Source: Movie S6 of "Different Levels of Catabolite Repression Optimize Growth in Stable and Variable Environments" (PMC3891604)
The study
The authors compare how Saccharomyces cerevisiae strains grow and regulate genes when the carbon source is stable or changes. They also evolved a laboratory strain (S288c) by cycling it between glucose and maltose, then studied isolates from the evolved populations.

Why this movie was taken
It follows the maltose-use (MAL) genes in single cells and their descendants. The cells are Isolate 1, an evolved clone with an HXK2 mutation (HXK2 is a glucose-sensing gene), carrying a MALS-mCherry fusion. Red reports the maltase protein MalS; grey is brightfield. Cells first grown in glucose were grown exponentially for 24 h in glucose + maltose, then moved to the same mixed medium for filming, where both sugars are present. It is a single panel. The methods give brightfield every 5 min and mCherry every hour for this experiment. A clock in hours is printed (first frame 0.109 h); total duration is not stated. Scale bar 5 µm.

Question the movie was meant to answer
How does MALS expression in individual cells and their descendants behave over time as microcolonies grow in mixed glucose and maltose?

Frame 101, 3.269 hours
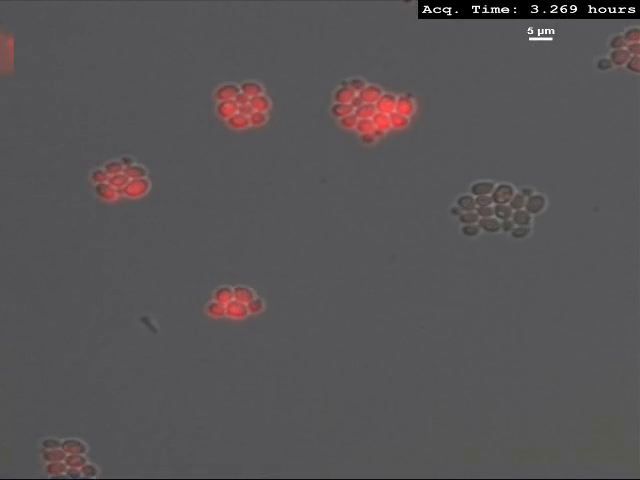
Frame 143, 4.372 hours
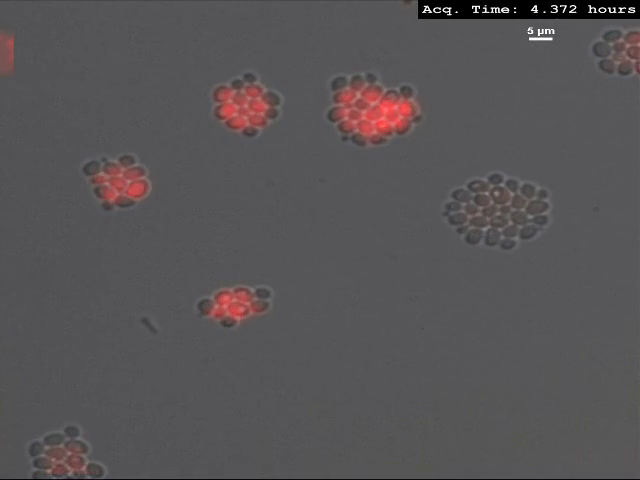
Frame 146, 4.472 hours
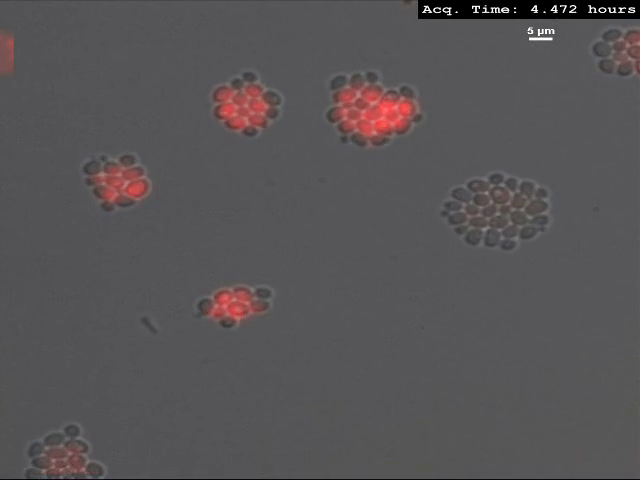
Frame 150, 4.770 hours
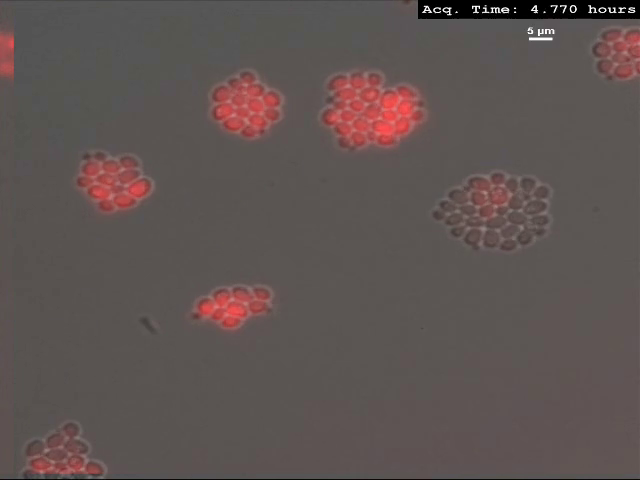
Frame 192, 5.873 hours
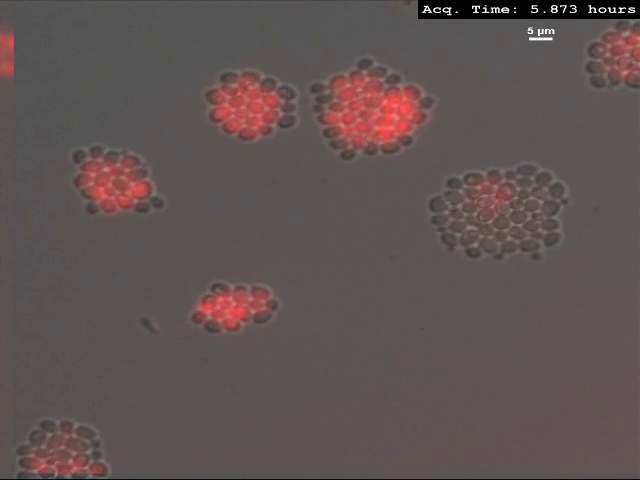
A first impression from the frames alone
Several staggered inductions fall in the same half of the OFF-founded colony, hinting at a hidden primed lineage. Seen: a weak glow in a few touching cells at 3.1 h becomes an induced patch by 4.6 h. A second group is weak at 6.1 h and bright at 9.1 h, and the left flank reaches moderate MalS by 9.1 h, while the right half stays low throughout. Inference: independent random switching would not especially favour one half. One founder branch may have inherited a sub-threshold state, such as a little transporter, MalR or internal maltose, or altered repression, that raised its descendants' chance of inducing for several generations before strong reporter signal appeared. Established: transporter-driven positive feedback can produce thresholds and hysteresis. This goes beyond the summary's idea of one ancestor per patch, because it predicts shared priming before separate switches. A mutation in one branch, or chance with so few events, remains possible.

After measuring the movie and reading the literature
Maltose genes switch on unevenly among founder cells
In the one yeast colony that looked switched off at the start, one of its four starting cells was already faintly making the maltose enzyme hours before its family glowed brightly, but a later bright patch appears to come from a different starting cell, so the lopsided pattern does not show one hidden primed family.

The test this idea needs, a permuted pedigree over many OFF-founded colonies, cannot be run: S6 offers one such colony with about three events, and the kinship of its starting cells predates filming. The measurements I could make mostly speak against a single primed branch.

The uneven induction itself is there. Red refreshes only every 1.5 h. An upper patch is bright by 4.6 h, a lower patch by 6.1 h and the left flank is moderate by 7.6 h, while the right half stays low. Compared at equal distance from bright cells, lower cells remain redder than right-side cells (median 22, n=5, against 6, n=6), so glow does not explain the lower patch. At 6.1 h the outer left flank does not differ from the right, and at 9.1 h it is unreliable because the colony touches a saturated ON neighbour.

I traced the early brightfield by hand from three cells and a bud: T, L, R and B. The upper patch is T and its later daughters. T, one of four starting cells, is red at 1.6 h when L, R and B read near zero. A weak spot in the held first overlay suggests T was faintly ON at the start, but the spot is absent in frame 1 and slightly off-centre, so this is only probable. The first 'switch' is therefore a slow rise in an already weakly expressing cell, inherited by most but not all of its line: T1 is not in the patch.

The lower patch traces to L and L2, a different starting cell. At 4.6 h the L and left territories are no redder than the right (5.4, 5.5 and 5.5), so no visible priming precedes them. At 3.1 h some inner right cells are as red as left cells. The central territory, of unresolved parentage and partly contaminated by glow, exceeds L's at 7.6 h. All three events avoiding R/B has a chance of about 0.29, and all falling in one half 0.25. In S7 one colony induces on opposite sides. In favour of a hidden state, L, L2 and L2's bud brighten together at 6.1 h.

The paper shows this colony and reports stochastic activation, lineage propagation, sectors and hysteresis. Inherited sugar memory is known. What remains is a founder-level reading of one colony. The molecular cause is untested; a shared hidden state remains possible at about 0.15.

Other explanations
1. One primed branch holding T and L but not R/B. For: R/B stays at 5-10 while T, T1/L1 and L territories rise; L, L2 and bud brighten together. Against: at 4.6 h the L and T1/L1 territories (5.4, 5.5) equal R/B (5.5), so no reporter-visible priming precedes the later events (a state the reporter cannot see is not excluded); T-L kinship predates the movie; central cell C, perhaps born from R or B, has an intermediate territory (partly glow); about three events in one colony, chance of all missing R/B about 0.29 by area and of all in one half 0.25; S7 colony with opposite inductions. About 0.15.
2. Position or neighbour effect. For: the left flank rises as the ON neighbour approaches. Against: the upper patch began when the colony was small and isolated, and the lower patch is not on the side nearest that colony. Not tested over replicate colonies. About 0.1 as main cause.
3. Glow or display artefact: likely for the 9.1 h left flank and part of the centre; excluded for the lower patch. About 0.03 as sole cause.
4. Mutation in one branch: untestable, about 0.03.
Remainder: other causes.

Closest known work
Nearest opened: PMC3891604, the source paper itself: same colony, stochastic activation, lineage propagation, sectors, hysteresis. Left as new: only the founder-by-founder reading of this one colony, including the weakly ON founder.
PMC6211830 (passages opened): glucose-maltose history dependence reaching daughters, reported not to depend on Mal protein inheritance; lag phase, not mixed sugar or an HXK2 mutant.
PMC7599190 (passages opened): review of GAL/MAL reinduction memory and its inheritance by lineage tracking.
PMC2652393 (not opened, abstract opening seen): heritable change in a bistable network.
From memory and not found in the open collection: a single-cell genealogy study of a yeast GAL switch with correlated switching of relatives. A lead only; it would likely remove novelty from the general idea.

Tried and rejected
Tests the claim needs and that could not be done: permuted-pedigree test over many OFF colonies (1 colony, about 3 events here); kinship of T, L, R and B (before the movie); transporter or MalR reporters; regrowth of halves.
Rejected: frame-by-frame onset times (red refreshes every 1.5 h); 9.1 h left flank as induction (touching ON colony); lower patch as glow; full automated pedigree (hand tracing to about 40 cells; later territories use optical flow with nearest-label filling, approximate). Parents of X2 and C stayed ambiguous. The birth of T1 from T rather than L, and T4 from T, rest on contact and bud timing.

